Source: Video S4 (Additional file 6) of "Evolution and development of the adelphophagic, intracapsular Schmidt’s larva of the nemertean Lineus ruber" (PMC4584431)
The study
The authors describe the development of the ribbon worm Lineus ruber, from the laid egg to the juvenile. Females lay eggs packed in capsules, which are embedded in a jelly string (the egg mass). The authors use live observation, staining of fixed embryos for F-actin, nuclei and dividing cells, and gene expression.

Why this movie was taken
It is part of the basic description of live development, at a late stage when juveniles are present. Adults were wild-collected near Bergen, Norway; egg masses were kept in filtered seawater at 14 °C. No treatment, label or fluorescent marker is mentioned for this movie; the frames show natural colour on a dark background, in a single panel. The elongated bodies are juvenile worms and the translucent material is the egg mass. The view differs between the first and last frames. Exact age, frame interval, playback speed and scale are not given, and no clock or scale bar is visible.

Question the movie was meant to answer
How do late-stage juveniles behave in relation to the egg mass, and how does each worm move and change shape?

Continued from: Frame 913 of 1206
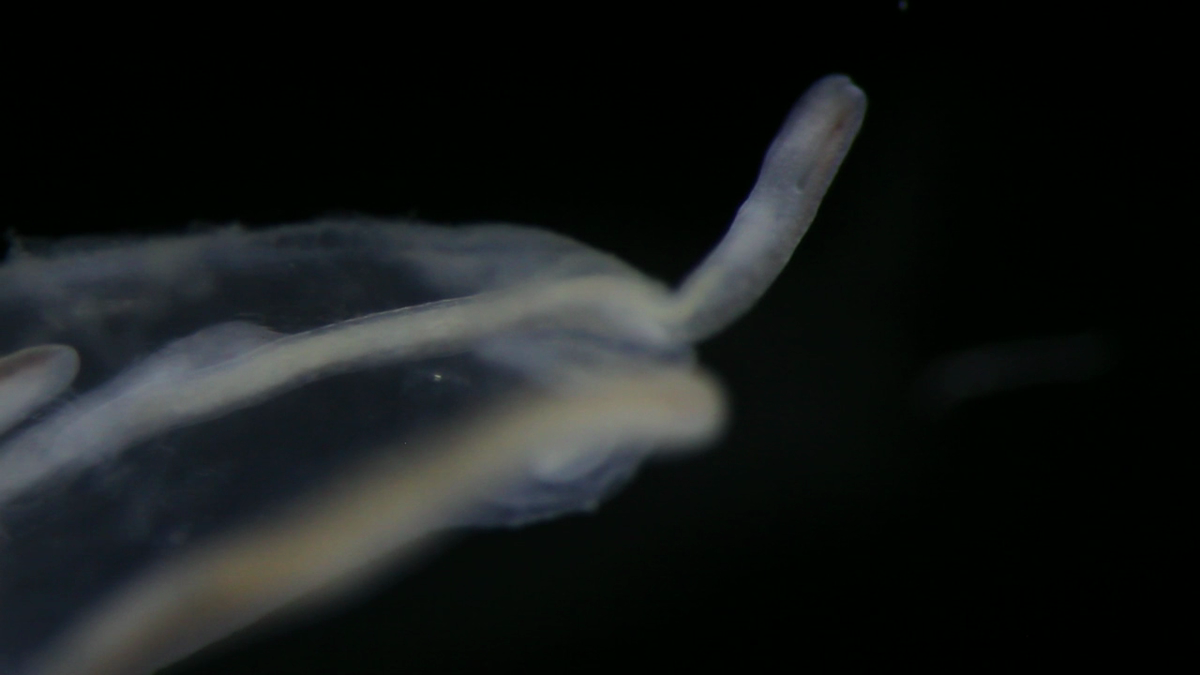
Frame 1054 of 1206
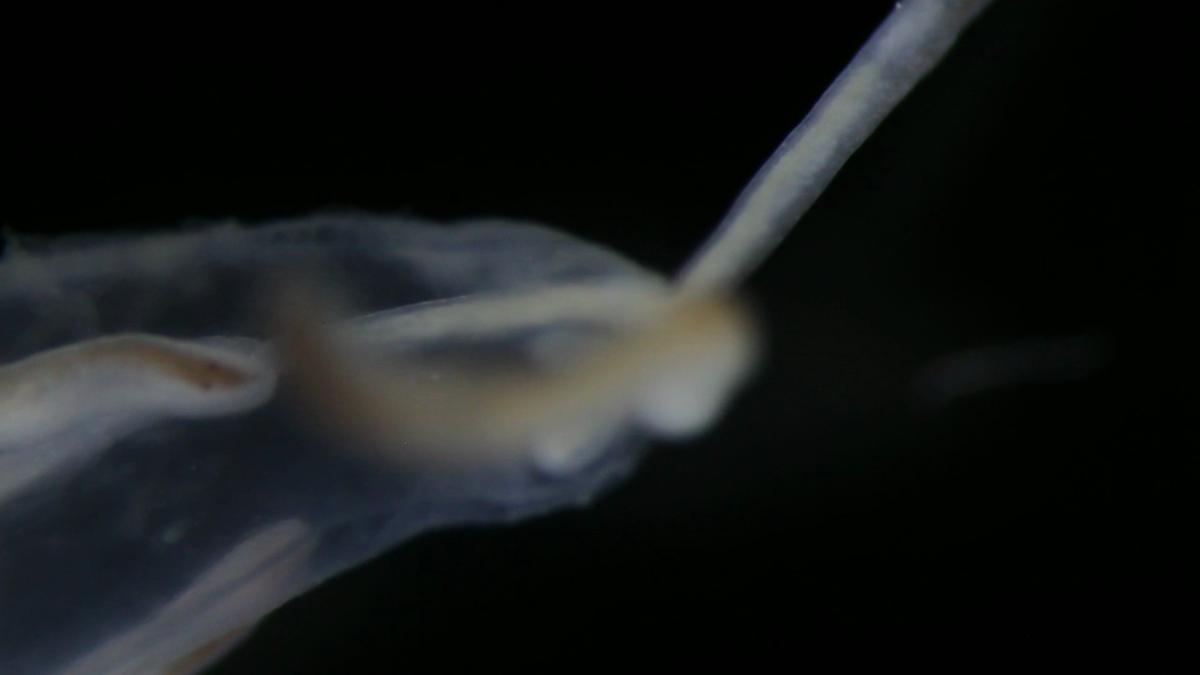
The slender juvenile extends much farther into open water in two surges, and this time yolk-bearing trunk follows its head. The front first narrows to a point and reaches out, nearly stalls as the head fills out, then advances again until it leaves the view. The cream gut, still mostly behind the exit before, now stretches well beyond it, while the trunk inside slims and its bend straightens. Circular squeezing probably drives each thrust, with ciliary gliding helping to carry the body through. The pinch at the exit persists, so a narrow opening probably still confines the trunk; full escape is not shown.

The broad juvenile bends across the jelly's inner edge until its front leaves the view, then straightens and swings a reddish-brown end back over its neighbours. That end is probably its head, so the pale end at the exit is probably its tail, which only slides slightly past the end wall. This supports a worm crawling or probing over the egg mass rather than one emerging through the exit. Behind, an eyespotted worm glides along the slender trunk toward the exit.

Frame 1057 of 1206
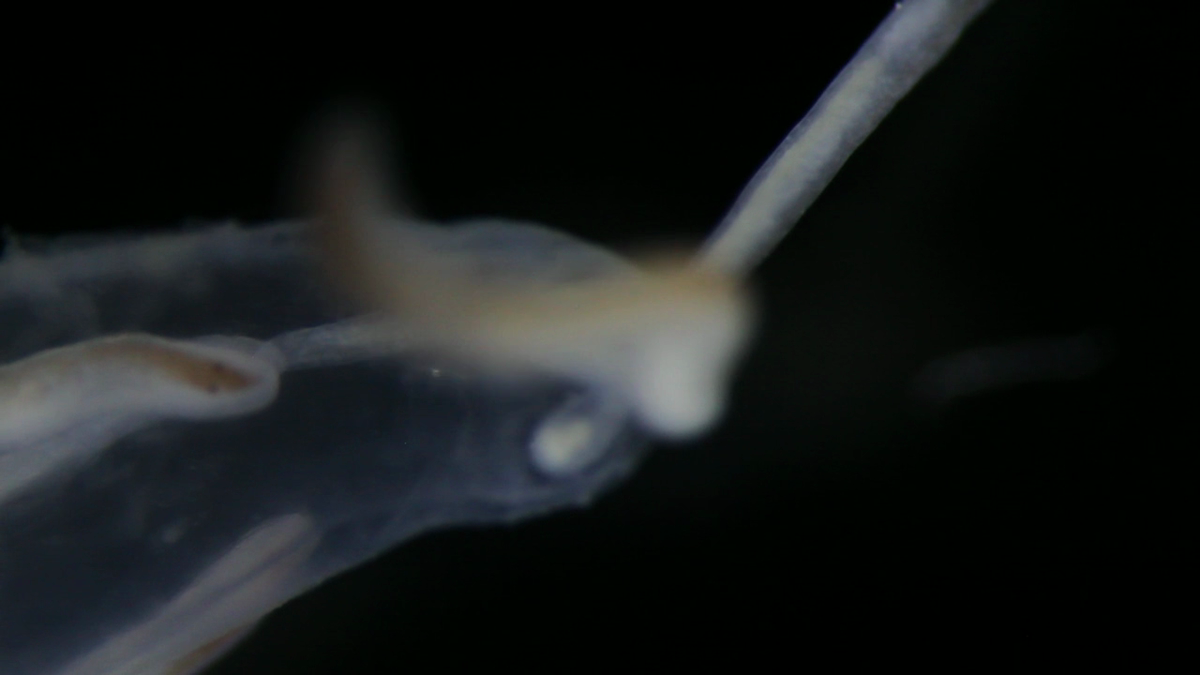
The broad juvenile flings its front half sideways within three frames, swinging from over its neighbours to past the outer edge of the jelly, while its pale rear stays almost fixed beside the exit. Ciliary gliding would carry the whole body along, so a swing about a held rear points to muscle: longitudinal fibres probably shorten quickly along the side facing the outer edge, bending the trunk against its incompressible contents. Adhesive mucus may anchor the rear, though neither mucus nor grip is visible.

The front crosses the jelly margin without denting it and hides the slender worm at the exit, so it lies above both. That strengthens the reading that this worm is outside the egg mass, crawling or probing. Its sweep uncovers the oval body, still in place, and a thin stretch of the slender worm's trunk reaching back to the eyespotted head behind. Those two worms barely move, so the swing is individual and does not disturb the jelly.

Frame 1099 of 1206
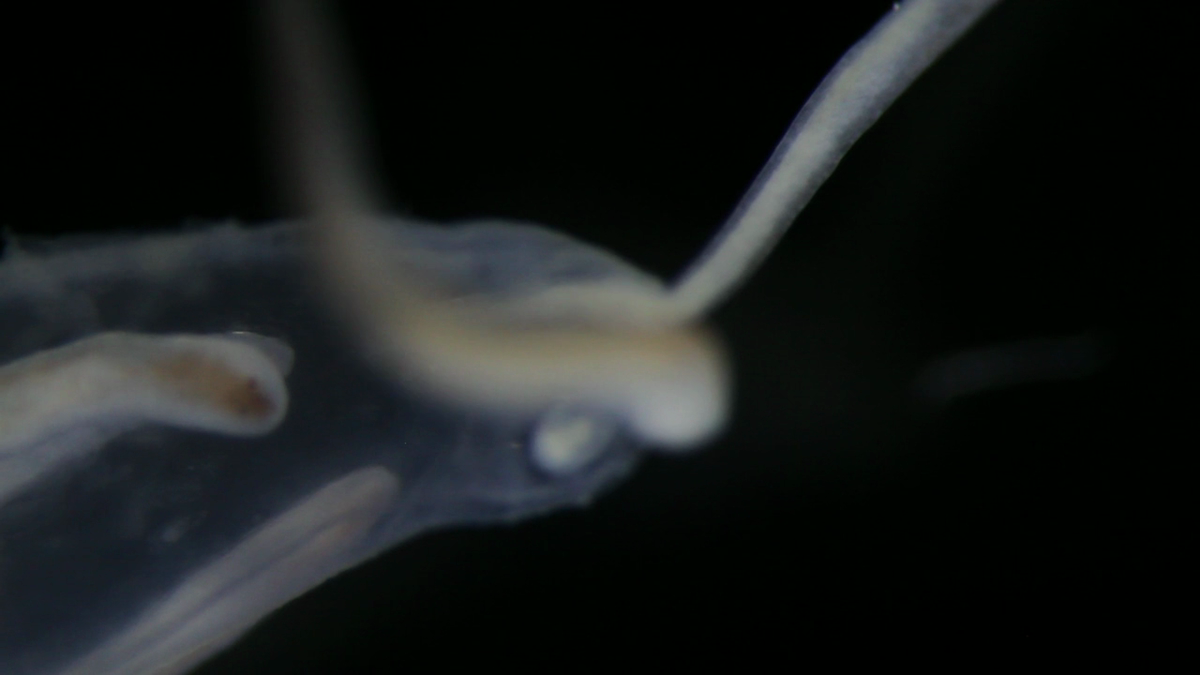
The slender juvenile is drawing its tail toward the exit, the strongest sign yet that a worm is leaving. The thin strand in front of the eyespotted head is its tapered rear: its tip separates from that head and slides steadily toward the exit until the broad worm hides it. Longitudinal contraction probably draws the rear up, with cilia helping it glide. The tip covers only about a quarter of its distance to the exit, so a long stretch still lies inside and escape is under way rather than nearly complete.

The broad juvenile first extends its front out of view beyond the jelly, fitting circular squeezing. Late on, its middle trunk swings back over the jelly, while its pale rear shifts only slightly. This again points to muscular bending about a held rear.

The eyespotted juvenile hardly advances; its head becomes blunter and its pigment shifts, so it is probably shortening and rolling. Another reddish-tipped worm glides steadily along the opposite wall, in the general direction of the jelly's end.

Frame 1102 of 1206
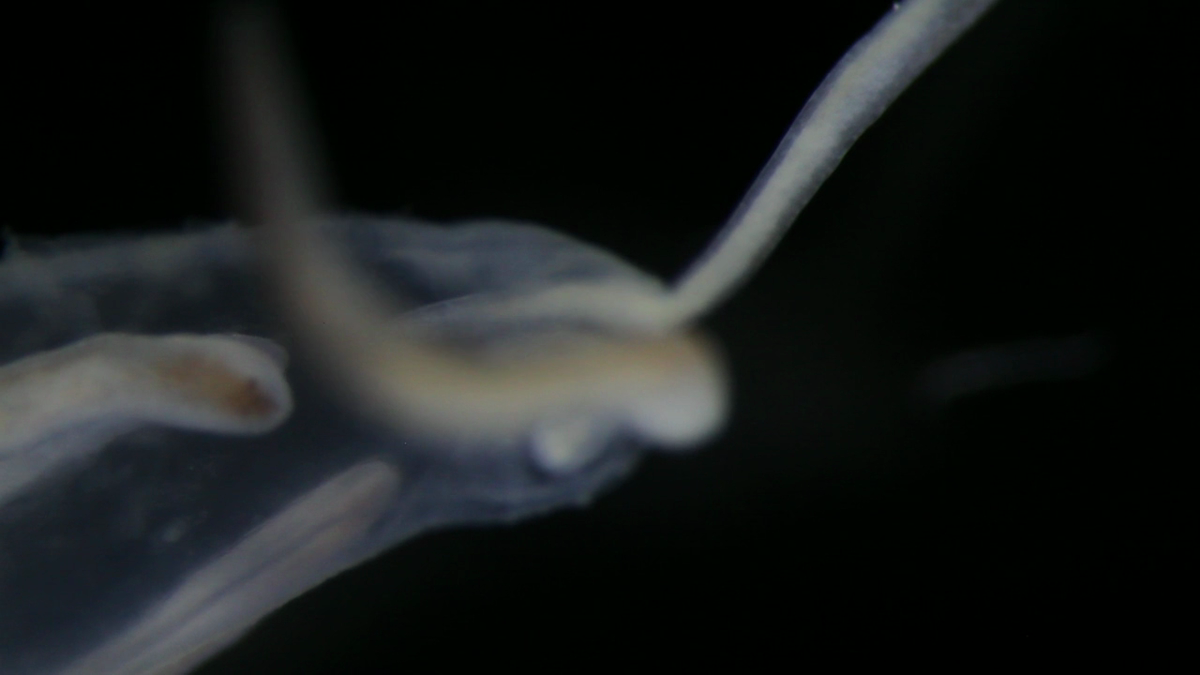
The broad juvenile continues the swing that began just before, carrying its middle trunk farther back over the egg mass while its pale rear stays put beside the exit. The bend also bows toward the oval body and covers more of it, while the visible part of the front trunk shifts away from the exit. Because the rear holds still, bending by one-sided longitudinal contraction explains this better than ciliary gliding. The head is out of view, however, so its pulling or pushing on something could contribute.

The swing uncovers more of the slender juvenile's rear, which tapers back inside the jelly and disappears beneath the broad trunk. A sizeable stretch therefore remains inside, although its tip cannot be placed. Its outer trunk hardly moves, probably a pause between pulls. The eyespotted and reddish-tipped worms are almost still, so the fast movement belongs to one animal and does not disturb its neighbours.

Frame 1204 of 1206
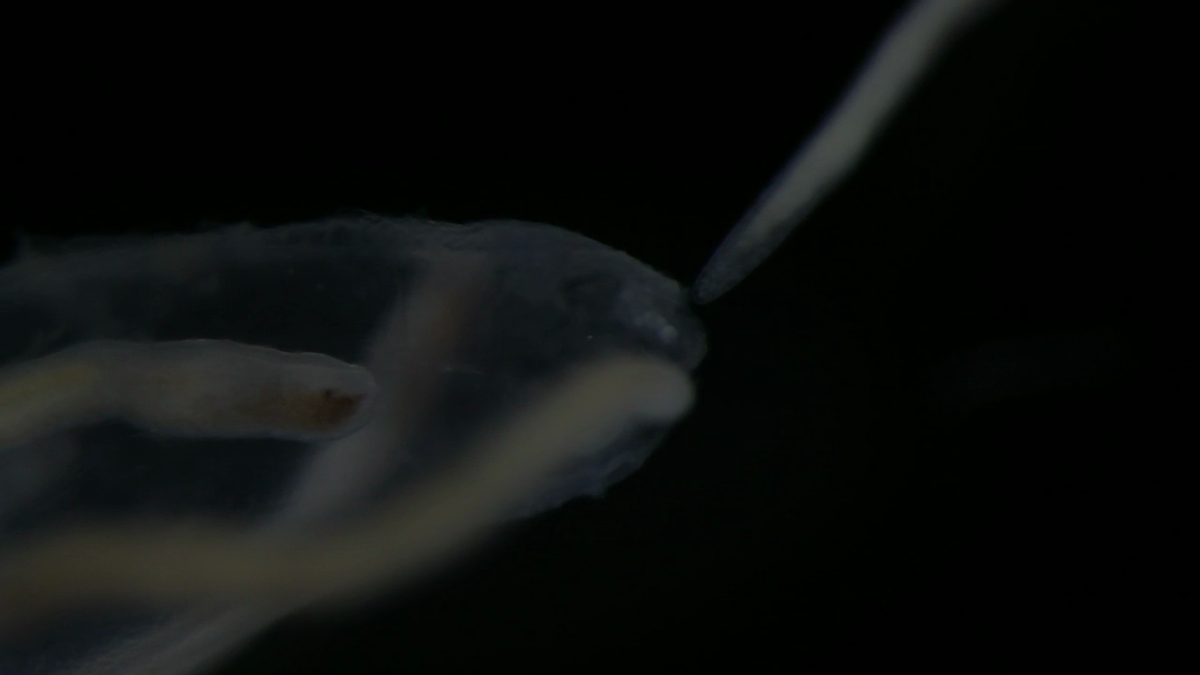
The slender juvenile draws its whole rear through the exit, the clearest complete passage out of the jelly in this movie. Its tapered tail tip comes into view inside, slides steadily to the end wall and bunches into a broad stub behind the narrow neck. It then slips out, leaving only its translucent tip at the margin. Bunching behind a pinch supports a narrow opening that soft tissue must squeeze through. Longitudinal contraction probably pulled up the rear, with cilia helping. The tip then lingers at the exit, perhaps held by mucus, so separation is not shown.

The broad juvenile swings its front across the jelly to the opposite side, quickly at first, then settles with its rear still beside the exit.

The reddish-tipped worm turns across the jelly past the eyespotted head instead of continuing to the exit. The eyespotted worm edges forward, its head alternating between pointed and blunt as muscles reshape it. The final dimming is a fade, so whether either follows remains unknown.

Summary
Juvenile *Lineus ruber* move through, over and out of their jelly by changing body shape, probably by squeezing a soft, constant-volume trunk with circular and longitudinal muscles while epidermal cilia, not resolved here, help them glide. In the first shot (frames 1–337, two takes joined by a dissolve at about 124–148), worms bundled along the jelly's bend advance head first and individually. One crossing worm is already outside, its tail overhanging the outer margin at frame 1. It stretches, glides across the surface, is shorter after the dissolve, probes and hooks over the inner margin (by 208), then backs away (by 325) while lengthening at both ends. In the second shot, at an end of the jelly, one juvenile puts its head into open water (by 502) and withdraws it (by 655) after a neighbour has reached the exit; the stout juvenile then emerges partway (from 682). In a third shot of the same end, fading in from about 856, a slender juvenile extends in surges (by 1054) and draws its rear through a narrow pinch (by 1204), its tail tip still at the margin. A broad juvenile, probably on the outer surface, repeatedly swings its front about a nearly fixed rear (862–1204).

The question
The movie answers it partly. Juveniles glide within the jelly, crawl over it (1–325), probe its end and sometimes retreat (502–655); one passes almost wholly out (1054–1204). Each worm moves largely independently, lengthening and thinning, shortening and thickening, bending, probably rolling, and reversing (55–325, 349, 1057–1102). The movie shows these shape changes clearly. It does not settle which muscles act, how much cilia contribute, or, for several worms, whether they are inside or on the jelly. With hidden time between takes and no time scale, neither speeds nor the fraction of worms leaving can be given, worms cannot be matched between shots, and final detachment is not shown.

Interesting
First, at least three juveniles use the same end of the jelly, and the slender one's rear bunches behind a persistent pinch (502–1204). This could mean that a small hole, existing or made by the first worm, serves later ones. I am fairly confident of a narrow exit, unsure of its origin. Dye or beads could reveal holes before and after first emergence.

Second, a juvenile withdraws its head soon after exposing it, faster than it extended (586–622), just after another worm crowds the same end. It may be reacting to contact or light, or sampling the water. Worms already outside also stay on the jelly and turn back at its margin. The retreats are clear; their causes are guesses. Comparing isolated and crowded worms under dim red and bright light would test this.

Third, emerging worms still carry a cream, probably yolk-filled gut, while white masses lie untouched in the first shot. Leaving may therefore not require using up food. I am moderately confident about the yolk, less about the masses. Lipid staining and growth of worms with masses removed could test this.

